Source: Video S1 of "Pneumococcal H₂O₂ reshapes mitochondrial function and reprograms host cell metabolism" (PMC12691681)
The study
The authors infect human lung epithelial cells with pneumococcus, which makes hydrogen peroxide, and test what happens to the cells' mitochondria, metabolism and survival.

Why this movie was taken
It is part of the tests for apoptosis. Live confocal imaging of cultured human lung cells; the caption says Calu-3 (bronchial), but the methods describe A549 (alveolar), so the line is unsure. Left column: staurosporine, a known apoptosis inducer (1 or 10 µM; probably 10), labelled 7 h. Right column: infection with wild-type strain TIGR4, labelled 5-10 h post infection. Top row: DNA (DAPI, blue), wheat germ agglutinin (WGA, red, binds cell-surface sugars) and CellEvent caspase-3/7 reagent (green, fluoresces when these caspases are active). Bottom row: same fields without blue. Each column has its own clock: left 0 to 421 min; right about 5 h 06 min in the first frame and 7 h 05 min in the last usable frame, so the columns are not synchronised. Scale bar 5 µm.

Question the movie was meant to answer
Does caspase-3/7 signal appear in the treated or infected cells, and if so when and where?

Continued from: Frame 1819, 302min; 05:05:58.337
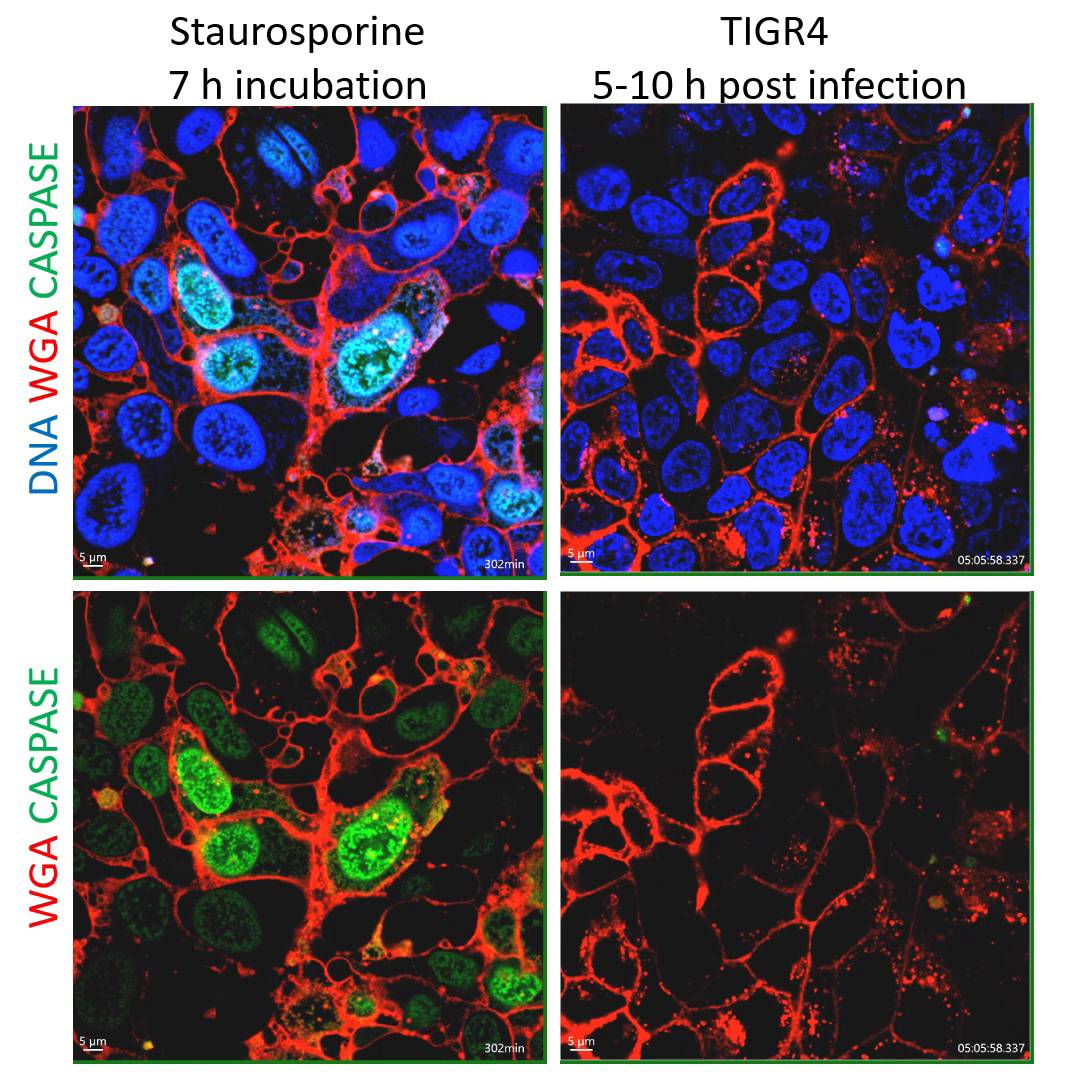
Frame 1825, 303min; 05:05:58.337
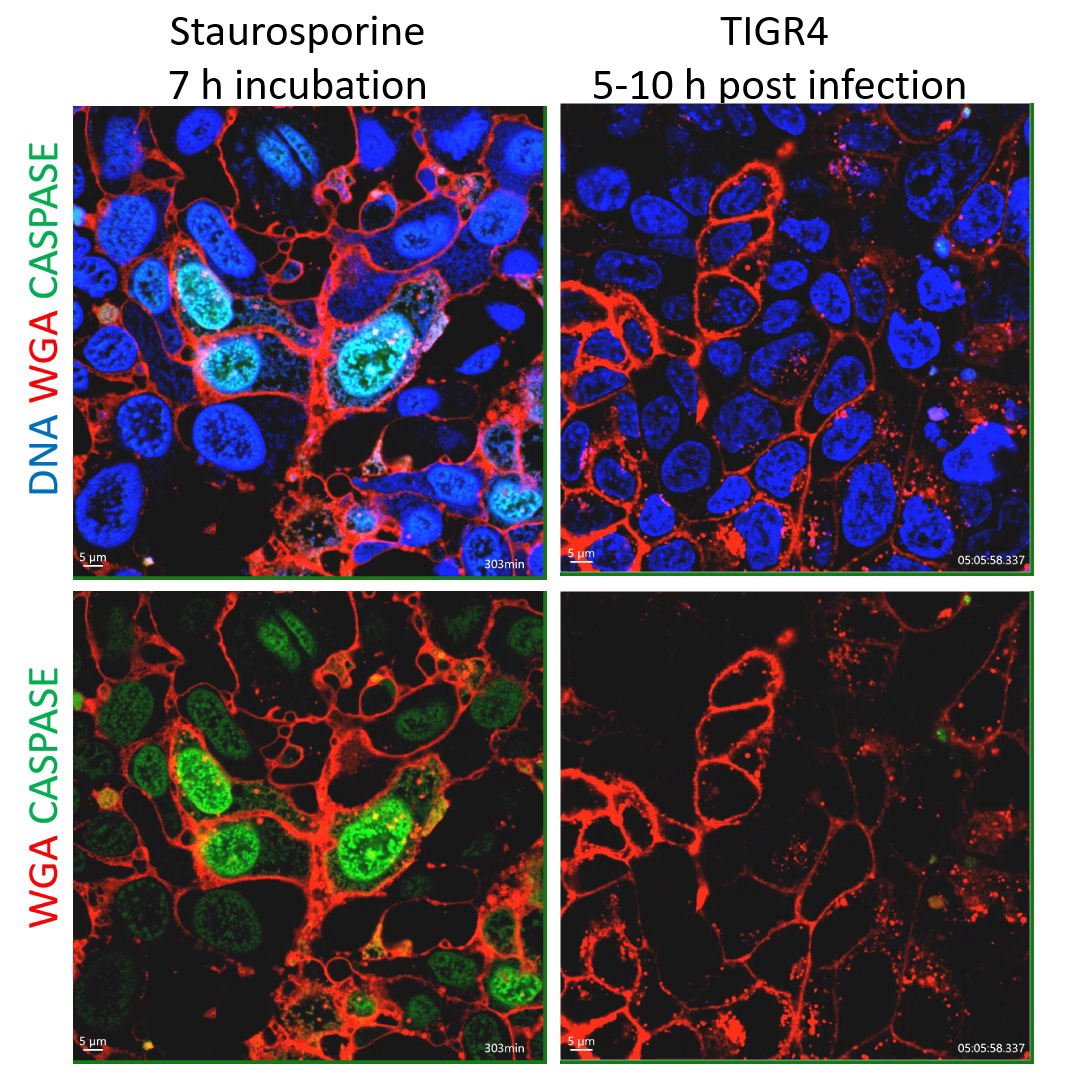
Neither population takes a visible step in this interval. Under staurosporine, one minute passes: the three strongly caspase-3/7-positive nuclei near the centre stay whole, their speckled cytoplasm keeps its weaker signal, and no faint nucleus switches on. Such a short pause is expected, since each activation so far took minutes and cells fire out of step. The infected cells are held at their 05:05 starting state, so their lack of nuclear caspase signal adds no new evidence.

A ragged DNA mass near the upper edge, probably the one noted early on, still has not divided or broken up and shows little caspase signal. About five hours is far longer than a normal mitosis, usually around an hour, so ordinary division now looks unlikely. A stalled mitosis, which kinase inhibition could cause, or simply an irregular nucleus fits better than advancing apoptosis.

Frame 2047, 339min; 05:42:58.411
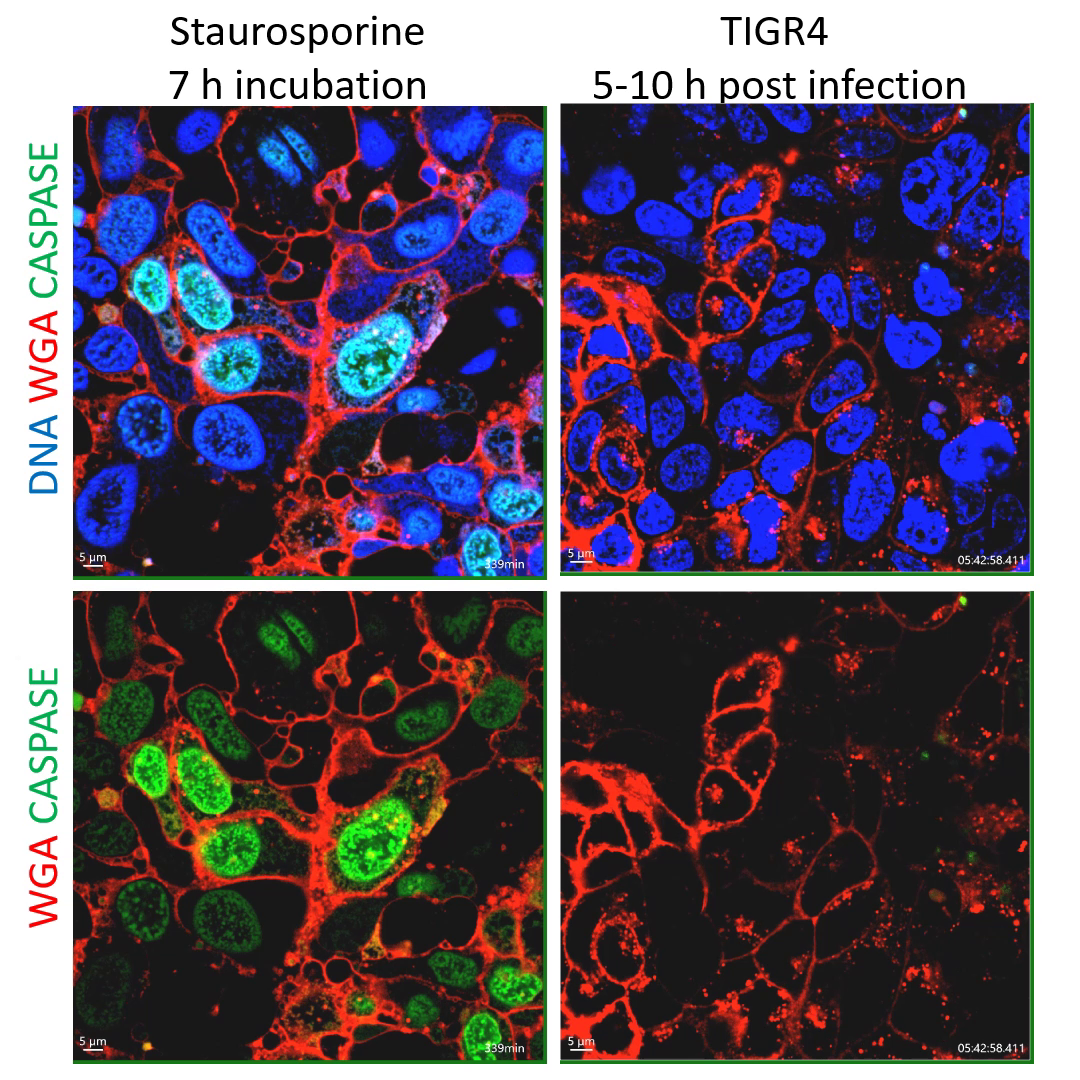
Under staurosporine, caspase-3/7 signal jumps in three more cells. A nucleus near the lower edge switches on at about 304-306 minutes. The small nucleus beside the uppermost strongly positive one follows at 312-317 minutes; its cytoplasm gains caspase signal first and WGA a few minutes later, so the membrane of this cell becomes leaky as the signal rises, as in its neighbour. The small nucleus below the large positive one then climbs clearly from about 323 minutes, together with a speckled bleb attached to it. Two of these cells lie far from the upper cluster, so each probably crosses its own death threshold; a local signal could still contribute where neighbours fire in turn. Leaky membranes may also let reporter in faster and sharpen the jumps. The strongly positive nuclei remain whole, even those active for over an hour.

The infected sheet is a replay of 05:05-05:42. Internal WGA puncta again gather in the chain's lowest cell while intact nuclei stay caspase-negative, adding no independent evidence.

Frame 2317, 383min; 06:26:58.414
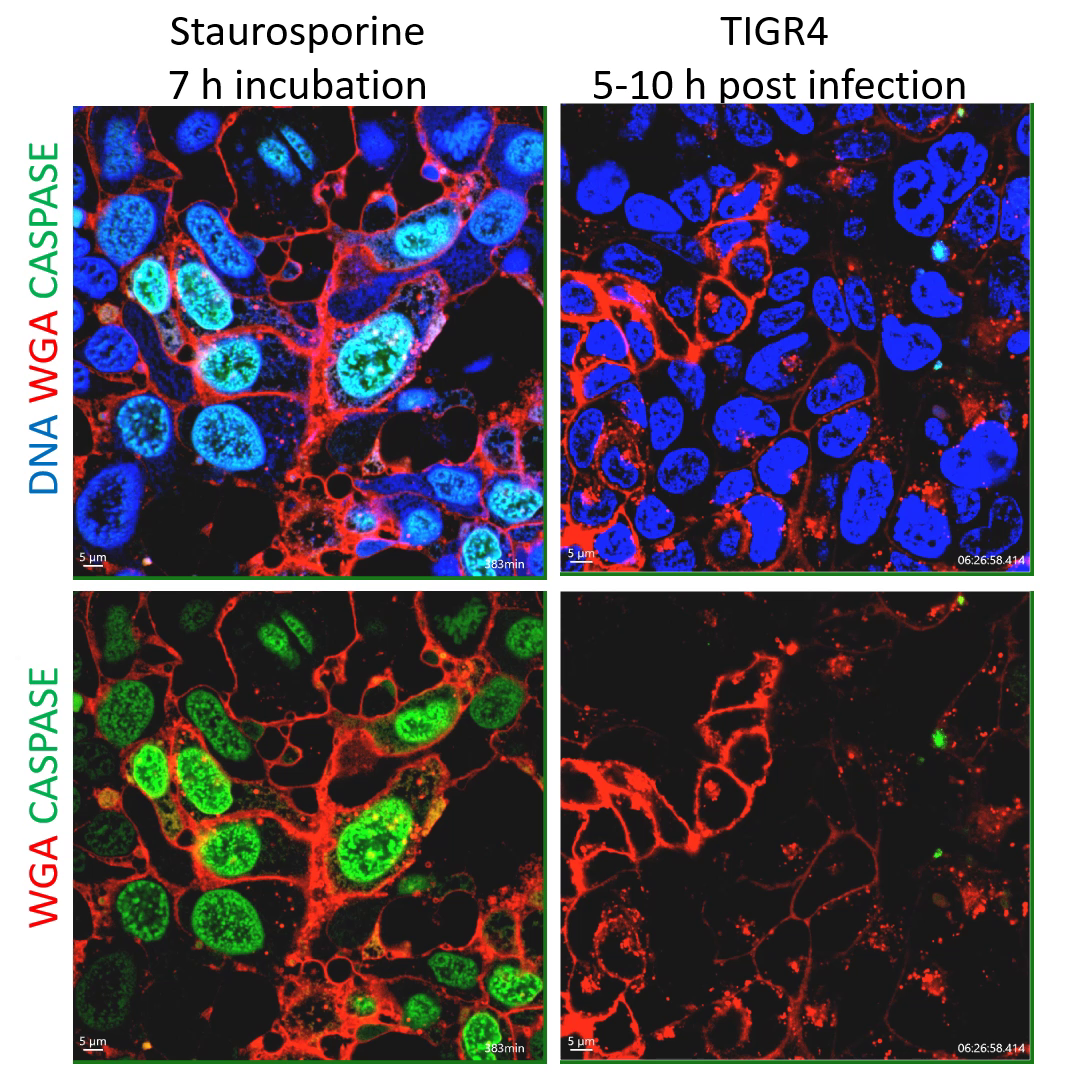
Under staurosporine, three more cells gain caspase-3/7 signal within minutes of each other. The large nucleus below the central group jumps at about 343 minutes, roughly tripling within ten minutes; a dark-spotted nucleus beside it rises more slowly. In the upper cells, a nucleus above the large positive one doubles in about a minute at 348 minutes and approaches a plateau over the next 10-15, with DNA stain rising sharply in its cytoplasm and WGA creeping in afterwards. Each nucleus stays whole. The jumps follow long faint phases, so these cells probably carried low caspase activity before membrane leakage helped the reporter in.

Several other nuclei rise modestly together. Such a shared, slow rise could be low-level caspase activity, but dye uptake or reporter leakage could add to it, so intensity alone does not show that each cell has committed. The small positive nucleus below the large one dims partly and looks smaller while nearby bubbles enlarge; it keeps its DNA stain, so it has probably shifted partly out of the plane rather than lost its caspase activity.

The infected sheet is still replaying: the same compact DNA body and smaller spot brighten again while intact nuclei stay negative.

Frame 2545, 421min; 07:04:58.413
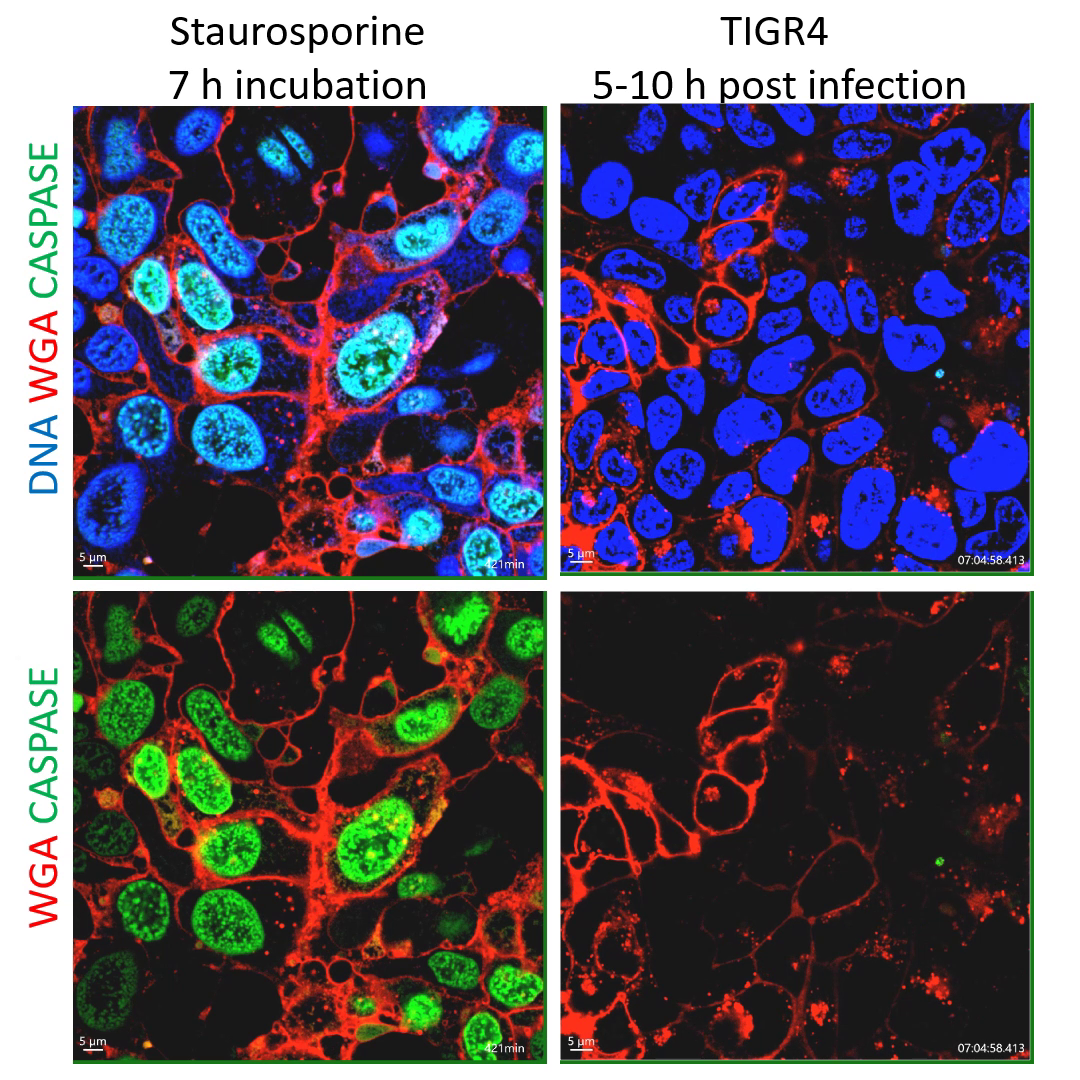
Under staurosporine, a cell that long resisted now shows strong executioner caspase signal. The irregular nucleus near the upper edge, the ragged DNA mass I had been following, rises slowly and then more than doubles between about 401 and 406 minutes, without changing its ragged outline or breaking up. Its cytoplasm gains caspase signal, and WGA enters it over the next minutes, so this cell's membrane is also becoming leaky. I earlier favoured a stalled mitosis or odd nucleus over advancing apoptosis; caspase activity now involves this cell, and it could have followed a mitotic delay. A rounded nucleus among the lower cells steps up again at about 414 minutes. The small nucleus below the large positive one returns abruptly to full brightness at about 400 minutes as a fainter one emerges where a bubble had been, supporting movement through the plane rather than fresh activation. The long-positive nuclei remain whole, nearly four hours on in the cell left of centre, which still excludes nearly all WGA.

The infected sheet still replays earlier events: the compact DNA body fades with its caspase signal by 07:05, the smaller spot persists, and intact nuclei stay negative.

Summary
Staurosporine is known to make mitochondria release cytochrome c, which activates caspase-9 and then caspase-3/7. The reporter's freed dye binds DNA, so activated nuclei light up. Staurosporine-treated cells begin with intact, negative nuclei. They form bubbles from about 45-48 min, and at 97-98 min one bubble floods with caspase and DNA signal inside its own outline; others do so at 122-124, 164 and 201 min, and several then take up WGA. Whole nuclei follow: one by 126 min, the cell left of centre at about 178-184 min, and its neighbours at 232-237 and 254-261 min. More fire one by one until 414 min, and most nuclei carry at least some signal by 421 min. Many of the sharp nuclear jumps coincide with, or are soon followed by, DNA stain and WGA entering the cytoplasm, so these cells turn leaky around then. The cell left of centre rises more slowly and keeps WGA out.

Infected cells meet pneumococcal hydrogen peroxide and probably pneumolysin. A few gather WGA puncta early, then puncta and borders fade across the sheet, while most nuclei stay caspase-negative. Early signal is confined to small bodies. One nucleus is faintly positive by 07:51, three more from 08:50-09:02, and two on the damaged side switch at 09:32-09:46. The infection movie reaches 10:05 and then loops, so its last frames are a replay.

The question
The movie answers it partly. Caspase-3/7 signal does appear under staurosporine, absent from nuclei at 0 and 36 min, present in some by 168 min, strong in the central cells at 302 min and widespread at 421 min. It lies mainly in whole nuclei, with weaker signal in cytoplasm and in blebs.

In infected cells, signal is rare and late: small bodies early, one faint nucleus at 07:51, then a minority between 08:50 and 10:05, with about three of some 47 nuclei strong at the end. The final 07:05 frame is a replay and cannot stand for the endpoint. Caspase activation is therefore not the majority response in this field and window. The infected panel dims at once at 09:23, so brightness before and after cannot be compared. With one field per condition and no untreated or caspase-inhibited control, the movie cannot show what causes the rare positives, or what happens after 10 h.

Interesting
1. In several staurosporine-treated cells the sharp caspase jump comes with a leaky membrane: DNA stain rises in the cytoplasm in the same minutes and WGA enters at the jump or soon after. Caspase-3 can drive this secondary necrosis by cleaving gasdermin E (PMC5216131). Alternatively, leakage comes first and lets reporter in. The timing is quite sure, the cause a guess. An impermeant dye, a genetically encoded caspase sensor, zVAD-fmk and gasdermin E knockout would separate these.

2. Nuclei stay whole for three to nearly four hours after strong caspase signal. Caspase activity may be too low to complete DNA cleavage, early leakage may stop the programme, or staurosporine may block the contraction that breaks nuclei apart. The persistence is quite sure; the cause is a guess. TUNEL, cleaved PARP and lamin staining would help, as would longer imaging.

3. Infected cells lose about a third of their WGA signal and half their puncta by 10:05, while the staurosporine sheet keeps its overall WGA signal over the same span, and one infected nucleus clears its centre before caspase signal appears. Neuraminidase removing sialic acid, or shedding of damaged membrane, could explain the loss; bleaching and focus drift compete. I am fairly sure of the change. Mutants lacking pneumolysin, neuraminidase or SpxB (the main peroxide source), uninfected controls and an impermeant DNA dye would test it.

